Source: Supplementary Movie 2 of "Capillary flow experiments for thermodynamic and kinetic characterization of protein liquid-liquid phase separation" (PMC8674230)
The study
The authors present an automated capillary method for quantifying protein phase separation and test it on three systems, one of them human α-synuclein. Microscopy is used alongside it to characterise the droplets.

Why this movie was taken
It is part of the basic description of α-synuclein droplets. There are no cells. The sample is purified, unlabelled wild-type human α-synuclein (100 µM) with 20% (w/v) PEG6000, a crowding agent, in 10 mM sodium phosphate, 200 mM NaCl, pH 7.4. Single bright-field panel, 40x objective, no fluorescent marker; the round objects are protein droplets. One frame per second; the printed clock runs from 0 to 51 s. Scale bar 5 µm. The age of the sample is not stated for this movie. The identification rests on the file's caption and frame rate; another movie in the set, in which buffer is placed beside the sample, uses the same protein and frame rate, so some doubt remains.

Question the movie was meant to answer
How do the droplets behave over time, and what does that suggest about their physical state?

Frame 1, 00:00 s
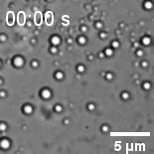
Purified α-synuclein has separated here into two phases: dense, protein-rich droplets and the dilute solution around them. The protein is a 140-residue, largely disordered chain with a basic, lipid-binding N-terminal region, a hydrophobic NAC segment and a strongly acidic C-terminal tail that normally helps keep it soluble. PEG takes up volume and favours protein-protein contacts, while 200 mM salt screens repulsion between the tails; together they probably push 100 µM protein past its saturation point. The protein is unlabelled, so the droplets stand out because their refractive index differs from that of the surroundings.

Demixing is already well advanced: dozens of round droplets are present, the largest roughly 1.3 µm across and many fainter ones smaller or out of focus. Their roundness fits interfacial tension shaping a liquid, but a droplet that formed as a liquid and later gelled could stay just as round.

The test is what happens on contact. Liquid droplets should fuse and relax into one sphere, whereas gelled ones should stick without rounding up. One large droplet abuts a smaller neighbour, and elsewhere three lie in a row, still distinct. One frame cannot say whether these are about to fuse, stably attached or merely overlapping at different depths.

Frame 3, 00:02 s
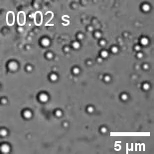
The droplets are being carried by the surrounding solution, and nothing clearly fuses. Neighbours mostly travel the same way while fixed marks, probably on the glass, stay put, so flow rather than stage drift or diffusion alone dominates. Droplets in the crowded region move up to about 1.3 µm in two seconds, whereas some sparse-region droplets move only about 0.2 µm. This uneven flow, perhaps from settling of the sample or evaporation, brings some droplets together and pulls others apart.

The large droplet that abutted a smaller neighbour shows this: their centres move from roughly 1.2 to 1.75 µm apart, with no visible bridge or tail. They were therefore not firmly stuck, and may only have been close or at different depths. The row of three bends as its members shift, so it was not a rigid cluster. Mobility shows that the droplets are suspended, but does not reveal whether their interiors are liquid; that still requires a clear contact followed by fusion or lasting adhesion.

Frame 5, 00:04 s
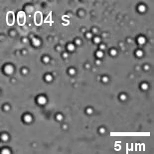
At least some droplets now behave as liquids: the two small ones beneath the large droplet at the edge of the group appear to fuse. Their centres are about 0.9 µm apart at 2 s and 0.8 µm at 3 s, and by 4 s a single round, larger and brighter droplet sits there. That growth fits pooled volume better than one partner drifting out of focus. Interfacial tension probably pulled the pair into one sphere once the solution between them drained, while weak α-synuclein contacts broke and re-formed inside. Rounding up within about a second suggests low viscosity relative to that tension.

A second large droplet is now pear-shaped, with a small neighbour on its upper flank: fusion under way, or overlap at different depths. Other close neighbours stay distinct, including the large droplet flanked by two smaller ones, so apparent contact does not always mean immediate merging. Flow continues to bring droplets together.

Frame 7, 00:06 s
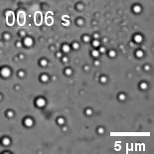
A second fusion appears to finish here, strengthening the case that these α-synuclein droplets are liquid. The pear-shaped droplet loses its small neighbour's distinct outline by 5 s, stays slightly elongated along their shared axis, and is round by 6 s. That sequence argues against the earlier alternative of overlap at different depths, since the small partner does not re-emerge alongside; the droplet now at its upper flank had been a separate, blurred one drifting into focus. Interfacial tension probably drives the rounding, resisted mainly by internal viscosity. The product of the earlier fusion also remains a single sphere.

Proximity still does not guarantee merging. In the central group, a small droplet swings around its larger neighbour with their centres still about 1 µm apart, and another large droplet closes from about 1.7 to 1.2 µm, yet all stay distinct. A thin film of PEG-rich solution may still separate them, or they may lie at different depths.

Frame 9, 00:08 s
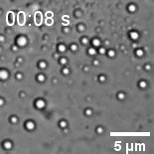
Coalescence continues, with three more apparent fusions in two seconds, so liquid behaviour is shared by several droplets rather than confined to an odd pair. In the central group, a small droplet about 1 µm from its larger neighbour disappears as a separate body by 7 s, leaving one bigger, round droplet. Below the adjacent large droplet, two small ones close from about 1.0 to 0.9 µm, then become one brighter sphere by 8 s. Near the clock, a large droplet is pear-shaped toward its small upper neighbour at 7 s and round at 8 s. This last sequence catches the relaxation itself, probably interfacial tension driving protein to flow from the high-curvature bulge into the larger body.

Another central pair separates from about 1.0 to 1.25 µm, so that close approach was not firm adhesion. A large droplet on the opposite side now bulges slightly; its partner is unclear, so fusion there is only a possibility.

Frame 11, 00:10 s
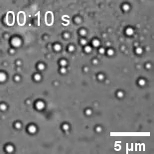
The α-synuclein droplets show how weak a brief change of shape is as evidence for fusion. The large droplet whose bulge had no clear partner is still slightly elongated at 9 s and round by 10 s. No partner re-emerges, as expected if interfacial tension has pulled in a fused bulge, but the droplet has not measurably grown, so a faint droplet crossing at another depth would fit as well.

A small droplet in the sparse region makes the same point: it gains a bulge at 9 s, yet by 10 s a separate faint droplet lies beside it. They probably overlapped at different depths without merging, so a brief pear shape alone does not prove fusion.

Flow keeps creating possible contacts: the pair below the central group closes from about 1.3 to 1.0 µm without merging. A faint third droplet beside its upper member vanishes, through fusion or loss of focus. Lower down, a small companion closes from about 0.95 to 0.65 µm and now resembles a tail, possibly early coalescence. Central neighbours shuffle without fusing, again indicating no rigid network.

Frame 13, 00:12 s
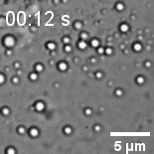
The α-synuclein droplets now give the clearest evidence so far of liquid behaviour: two pairs are caught mid-fusion and are round a second later. The pair below the central group, about 1.0 µm apart at 10 s, is a dumbbell with a visible neck at 11 s and one larger sphere by 12 s. In the central group, two droplets close from about 1.35 µm at 9 s to 1.1 µm at 10 s, form a pear shape at 11 s, then likewise become one. Both spheres are about as wide as the pooled volume of their parents predicts. Once a neck opens, its sharp inward curvature probably draws protein in from both sides. Rounding at this size takes no more than about a second, so the frame rate gives only an upper limit on the relaxation time.

The lower droplet's tail is gone by 11 s without a partner reappearing, favouring coalescence. A distorted droplet left of the centre is different: a faint droplet drifts up to it at 10 s, makes a tail at 11 s and stands clear on the other side by 12 s, so it passed at another depth. Other pairs 1.0–1.5 µm apart approach but remain separate, so collision and film drainage, rather than rounding, probably limit coarsening.

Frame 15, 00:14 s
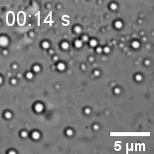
The α-synuclein droplets continue to coalesce. In the central group, two similar small droplets close from about 1.1 to 0.95 µm apart at 13 s and are a single larger, brighter sphere by 14 s. Both were sharp and separate a second earlier, neither reappears nearby, and the sphere is as wide as their pooled volume predicts, so fusion is a better explanation than loss of focus. Draining of the film, neck opening and rounding therefore all fit within about a second.

The distorted droplet left of the centre did not fuse. Its long axis swings between 12 and 13 s, and it is round by 14 s at its old size, with a second faint droplet newly clear below it. That faint droplet entered from the opposite side and held a steady course across, as another did just before. The droplets therefore lie in layers of solution moving in different directions, and crossing in depth can imitate a relaxing fusion.

Other neighbours persist: one central pair stays about 1 µm apart throughout, and a small droplet swings around its large neighbour without merging. This is consistent with a film of PEG-rich solution, or a difference in depth, delaying contact.

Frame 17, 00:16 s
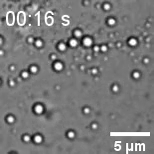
The α-synuclein droplets keep coarsening by fusion, and larger ones grow by absorbing small neighbours. In the central group, a small droplet 1.1–1.2 µm from two larger ones is gone by 15 s. The droplet on one side is then bigger and round and sits between their former positions, so those two probably merged.

Below the group, a small droplet closes on a large one from about 1.25 to 1.0 µm and appears joined to it at 15 s, where the large droplet is drawn out toward it. By 16 s the large droplet is round and larger. The small droplet now at its flank is a different one that trailed behind. A faint companion also vanishes, by fusion or loss of focus.

In the sparser region, a droplet whose faint neighbour has closed in is now pear-shaped, possibly early coalescence, though overlap in depth is not excluded. The long-lived central pair stays about 0.9–1.0 µm apart without merging, so the delay still seems to lie before neck opening.

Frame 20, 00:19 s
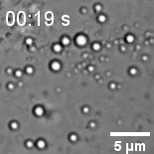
The long-lived central pair of α-synuclein droplets finally merges, supporting the idea that waiting, rather than rounding, takes most of the time. After seconds at about 0.9-1.0 µm apart, the pair is one larger, round droplet by 17 s. Film drainage and rupture probably set the delay; once a neck opens, the fluid interior relaxes in under about a second.

Larger droplets behave the same way. Below the group, the trailing small droplet closes on its large neighbour from about 1.3 to 1.1 µm and is absorbed by 18 s. In the group, the largest droplet and its upper neighbour approach from about 1.6 to 1.4 µm, then are one conspicuously bigger sphere at 19 s, so pooled volume explains the growth.

Two other shapes were not fusion. In the sparse region, the pear-shaped droplet's small partner keeps a steady course across it and emerges on the far side, about 0.8 µm away. Near the clock, a pair's elongation turns from sideways to vertical as a faint droplet descends past a brighter one moving sideways, then separates. Both pairs probably crossed at different depths in sheared solution.

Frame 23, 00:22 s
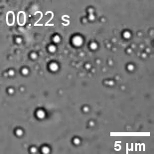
The α-synuclein droplets still coarsen, though more slowly than before, and small ones join too. To the right of the group, two faint droplets about 0.75 µm apart blur into one elongated body at 20 s, then give a single brighter, rounder droplet at 21 s, probably by fusion. That product and a larger neighbour then close from about 1.0 to 0.6 µm and form a dumbbell. They are travelling steadily in opposite directions, as expected for droplets in different layers of the flow, so crossing in depth is at least as likely as an opening neck. Above the group, a pair closes from about 1.45 to 0.8 µm and also appears bridged, probably an opening neck, although only rounding with lasting growth would confirm it.

Larger droplets again wait: the central pair swings round while staying about 1.35 µm apart, consistent with an undrained film. A faint body passing over its upper member may cause the new point there.

Near the clock, the two droplets that crossed earlier have now drawn about 2.7 µm apart, so they were not firmly attached.

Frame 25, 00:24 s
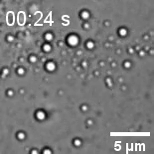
The α-synuclein droplets still merge as liquids: the bridged pair above the group is a short rod at 23 s and one large sphere by 24 s. A third droplet, which looked joined to the rod, now sits about 1.4 µm from the new sphere as a separate round body. Fusion therefore took only the pair whose neck had opened; the third may have been touching, or just overlapping in depth.

The dumbbell to the right of the group did not round up. It looks compact at 23 s but two-lobed again at 24 s, with its lobes on exchanged sides. Each member has kept its own straight course, one rightward and one leftward at roughly 0.2 µm/s, so the two are passing at different depths; neither stalled rounding nor tumbling of a stuck pair is needed.

The central pair remains about 1.4 µm apart. Its upper member is round again with a faint droplet beyond it, which favours overlap for that point. Below, a large droplet briefly points toward a faint neighbour that then disappears, through fusion or by passing over or under it.

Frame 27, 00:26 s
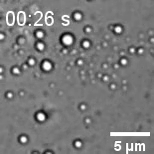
The α-synuclein droplets here give no secure fusion, because small droplets keep crossing larger ones in the sheared solution. Below the central pair, the large droplet's small upper-left neighbour, about 1.3 µm away at 24 s, is gone by 25 s and the droplet is pear-shaped toward that side. At 26 s it is still pointed, but a second faint droplet was following the first and reaches the rim then. The two frames of distortion are therefore probably two arrivals, not one slow relaxation, and the droplet may be absorbing them or merely overlapping them.

On the far right, a faint droplet about 0.9 µm from a brighter one vanishes as that one elongates, then looks round. They had been moving steadily toward each other and the round body is no larger, so they have more probably lined up in depth than merged.

The doublet to the right of the group opens to about 1.05 and then 1.4 µm as its members continue past one another, which confirms that they never merged or stuck. The left-edge droplet's tail likewise separates. The central pair drifts to about 1.5 µm, while a new bulge on a droplet left of the group remains unresolved.

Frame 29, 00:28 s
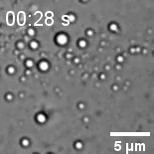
The α-synuclein droplets mostly slide past one another in this interval, and no fusion is secure. Two small droplets to the right of the group, about 0.85 µm apart at 26 s, are one elongated body at 27 s and a round droplet by 28 s. They were travelling in opposite directions at about 0.2 µm/s and the round body is no wider than either, so they have probably lined up at different depths rather than merged.

Other apparent contacts come apart in just this way. On the far right, the faint droplet that seemed to vanish into a brighter one is visible on its other side at 27 s, about 0.95 µm beyond it by 28 s; the brighter one now touches or overlaps the inner droplet, about 0.65 µm away. The bulge left of the group was also overlap or unmerged contact, for a separate faint droplet emerges from it by 27 s and moves away. Such steady passage past one another shows droplets carried in layers of solution at different speeds, with no gel linking them.

The large pointed droplet below the central pair is round by 27 s, consistent with either absorption or passage of its small neighbours. The central pair has not merged and drifts to about 1.7 µm. A new bulge on the upper-right droplet remains unresolved.

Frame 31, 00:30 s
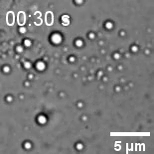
The α-synuclein droplets still fuse as liquids, with one convincing pair. On the far right, the middle and inner droplets, about 0.65 µm apart at 28 s, become a short rod and then one wider, brighter sphere by 30 s. Their contact was therefore probably real, while the outer neighbour stays separate about 1.6 µm away. Rounding again takes no more than about a second, as expected if interfacial tension easily overcomes internal viscosity.

Below the largest droplet, two small ones close from about 1.2 to 0.65 µm, look two-lobed at 29 s, and form one round body by 30 s. They have been moving toward each other from opposite sides, and the body is brighter but no wider than its parents, so they may only have lined up in depth.

Right of centre, the droplets that lined up at 28 s are now about 0.95 µm apart, each still on its own course, so they crossed without merging. The upper-right bulge was not fusion either: a faint droplet separates and is nearly 2 µm away by 30 s. The central pair also drifts apart, to about 1.8 µm, and two left-hand droplets approach to about 1.25 µm without merging.

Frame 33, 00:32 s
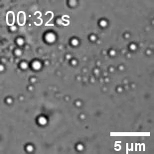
The α-synuclein droplets mostly pass one another here without fusing. The bright, round body below the largest droplet is a short rod at 31 s and two round droplets about 1.0 µm apart by 32 s, on exchanged sides. Interfacial tension opposes spontaneous splitting, and each droplet has held a steady course, so the pair had lined up in depth, adding their contrast. A brighter, round body in a single frame is therefore weak evidence for coalescence; lasting growth matters more.

One fusion remains plausible: the droplet beside the second-largest loses its small upper-left tail by 31 s and stays round, though the faint partner may have defocused. The upper left-hand droplet is misshapen at 31 s and round at 32 s, but a faint neighbour close by leaves overlap possible. Its lower partner stays separate, about 1.35 µm away, and flow spreads the central pair to about 2 µm.

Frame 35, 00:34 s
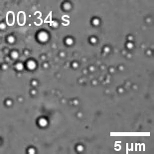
The α-synuclein droplets show one probable new fusion, while shear does more to separate and overlay neighbours. In the upper middle, a small droplet about 0.9 µm from a brighter one is gone by 33 s, when the brighter droplet is drawn out toward that side; it is round by 34 s with no partner re-emerging. This fits rounding under interfacial tension within about a second, though lasting growth cannot yet be shown.

Elsewhere flow keeps pulling neighbours apart: the two left-hand droplets separate from about 1.35 to 2.0 µm, and a small pair right of the second-largest droplet from about 1.0 to 2.05 µm. In the sparse region, a faint droplet and its brighter neighbour move in opposite directions, closing from about 1.55 to 0.55 µm. They probably lie in layers moving differently, so overlap is as likely as contact. New tails on two other bright droplets, where faint neighbours have closed in, also remain unresolved. The upper-right pair closes to about 0.95 µm without merging.

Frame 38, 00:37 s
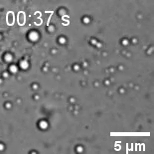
The α-synuclein droplets show one more convincing fusion. At the upper left of the central group, a large droplet is drawn out toward its faint left-hand neighbours at 35 s, round by 36 s and still broader at 37 s. This lasting growth, with no partner re-emerging beside it, suggests liquid relaxation, although some blur could exaggerate the size. Right of centre, an irregular small cluster likewise becomes a brighter, round droplet from 35 s onward, beside a faint one that stays separate.

Two earlier ambiguities resolve against fusion: the sparse-region droplet's faint neighbour re-emerges about 1 µm away, and the upper-middle droplet leaves its faint tail behind as a separate body. Both were probably overlap in depth.

That upper-middle droplet meanwhile closes steadily on another, from about 2.0 to 0.8 µm, forming a two-lobed pair. They may be touching with a film still draining, or overlapping; rounding with lasting growth would decide. The upper-right pair swings round and opens to about 1.2 µm, so it was not firmly stuck.

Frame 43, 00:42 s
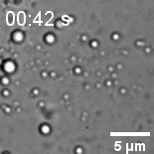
The α-synuclein droplets still behave as liquids late in the record, with two of the better-supported fusions so far. In the central group, two large droplets stay about 1.5 µm apart through 39 s, then become one conspicuously bigger sphere by 40 s, still large and round at 42 s. Above them, a droplet and its fainter neighbour close from about 2.1 to 1.1 µm by 40 s and are one larger, round droplet at 41 and 42 s. Both products are as wide as pooled parental volume predicts. Interfacial tension therefore still rounds even large bodies within about a second, with no sign of arrested, gel-like merging.

The two-lobed pair in the upper middle looks round by 39 s, but a small droplet separates on the far side by 41 s and is now about 1.5 µm away. It lies on the straight course, about 0.4 µm/s, that the incoming member had followed, and the droplet left behind has not grown. The two therefore crossed at different depths without fusing. The upper-right pair spreads to about 3 µm; its smaller member is now elongated beside another droplet, unresolved.

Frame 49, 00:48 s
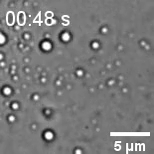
Shear between layers of solution now dominates what the α-synuclein droplets do, and only one fusion is favoured. At the lower left, a droplet's tail vanishes by 43 s and the droplet stays round with no partner re-emerging, which favours fusion there. At the top, a small droplet sweeps toward a large one moving a different way, closing to about 1.15 µm at 46 s, and is lost in its outline at 47 s. The large droplet's slight bulge then shifts from the side of approach toward the top by 48 s, following the small droplet's straight course, and the large droplet has not grown. The small one is therefore more probably crossing at another depth than being absorbed. A faint droplet that reaches another large one at 47 s has also disappeared, through fusion or overlap.

The elongated upper-right droplet was probably an overlap: a faint body separates to about 1.75 µm, while its other neighbour closes from about 1.25 to 0.75 µm without merging. At the left, a short rod at 47 s is two-lobed at 48 s, so unmerged contact or overlap is likely. The largest droplet drifts out of the field rather than dissolving, and many small ones come into view near its exit.

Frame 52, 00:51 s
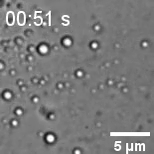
The α-synuclein droplets still look liquid at the end of the record. The upper-right pair, 0.7-0.75 µm apart at 48 s, is an elongated body at 49 s, then a brighter round droplet at 50 and 51 s with no partner re-emerging. Interfacial tension therefore probably rounded it within about a second of neck opening, though two frames are few for a pair this small. At the left edge, two droplets about 1 µm apart also become one larger body, but it is cut off by the field, so fusion there is likely rather than certain.

Contact still often fails. At the top, the small droplet that had merged with a large droplet's outline reappears on the far side at 49 s and is about 2 µm away by 51 s, so it crossed without fusing. The left-hand two-lobed body opens to about 1.25-1.6 µm, confirming it was unmerged, and a bright droplet right of centre sheds its tail as a separate droplet. Another closes on the largest remaining droplet from about 2.75 to 1.45 µm without joining.

Overall, fast rounding after variable waits points to fluid interiors. Fifty-one seconds on a sample of unknown age cannot exclude later hardening: elsewhere, α-synuclein droplets made with a longer PEG recovered fully from bleaching when fresh but not after 48 h [PMC10216457].

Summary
Α-Synuclein, a largely disordered chain, has demixed with PEG and salt into protein-rich droplets. These probably stay condensed through weak, reversible contacts, while interfacial tension keeps them round. Demixing was already advanced at 0 s, so the movie shows coarsening, not nucleation. Uneven flow carried droplets past one another, and well over a dozen pairs appeared to fuse. Two pairs necked at 11 s and were single spheres by 12 s. A pair that had waited for seconds at 0.9-1.0 µm merged by 17 s, and the largest droplet absorbed a neighbour by 19 s. Another pair became a rod at 23 s and a sphere at 24 s. Late on, two large droplets merged by 40 s, and a small pair probably rounded by 50 s. Many contacts were only crossings at different depths: droplets lined up, looked pear-shaped, two-lobed or round for a few frames, then emerged on opposite sides on unbroken courses, as at 10-14, 21-26, 24-28, 26-30, 28-32, 36-42 and 46-50 s. Flow also exchanged droplets across the field, so droplet counts and sizes do not measure coarsening alone.

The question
The movie answers this partly, but points strongly one way: the droplets collide, often after a wait, coalesce and round up within about a second, as liquids do. The best evidence is 10-12 s (two necks, then spheres), 22-24 s (rod, then sphere), and 39-42 s (two large droplets becoming one that stays larger). In the clearest fusions the product's diameter matches pooled parental volume to within about 10%, whereas the false product at 30 s was no wider than its parents. No pair clearly stuck in a half-fused shape. At one frame per second the viscosity cannot be measured, and 51 s of a sample of unknown age says nothing about later gelation or amyloid formation. The paper's companion movie is described as showing α-synuclein droplets re-dissolving in buffer after 24 h, whereas another study, with more protein and a longer PEG, found poor bleaching recovery at 48 h [PMC10216457].

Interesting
Waiting outlasts rounding. Pairs linger about 1 µm apart for seconds, then merge within a frame or two. Drainage of the PEG-rich film, or surface charge from acidic tails, may limit coarsening. I am moderately confident of the pattern, less of the cause, because the gaps are near the resolution limit and depth differences look similar. Fast confocal imaging of optically trapped pairs, across salt concentrations and with C-terminally truncated protein, would test it.

Size does not visibly slow rounding. The two largest fusions, at 18-19 and 39-40 s, gave droplets about 1.3-1.4 µm wide that were round by the next frame, implying a viscosity-to-tension ratio of at most about 1 s/µm. The pear shape at 25-26 s looked slower, but a second small droplet was arriving. Confidence is moderate for the limit, since no relaxation was resolved. Imaging at 100 frames per second or more, plotting relaxation time against size, would turn it into a value.

The solution is sheared: in the upper half, sharp droplets typically drift one way at 0.15-0.3 µm/s, while many faint, probably out-of-focus ones drift the other way at up to about 0.2 µm/s. This flow may drive most collisions. Many small droplets also remain near large ones at 22, 32 and 51 s, so ripening through the dilute phase may be slow compared with fusion, though flow brings in new droplets and confidence is low. A sealed, flow-free chamber with three-dimensional tracking would separate these.

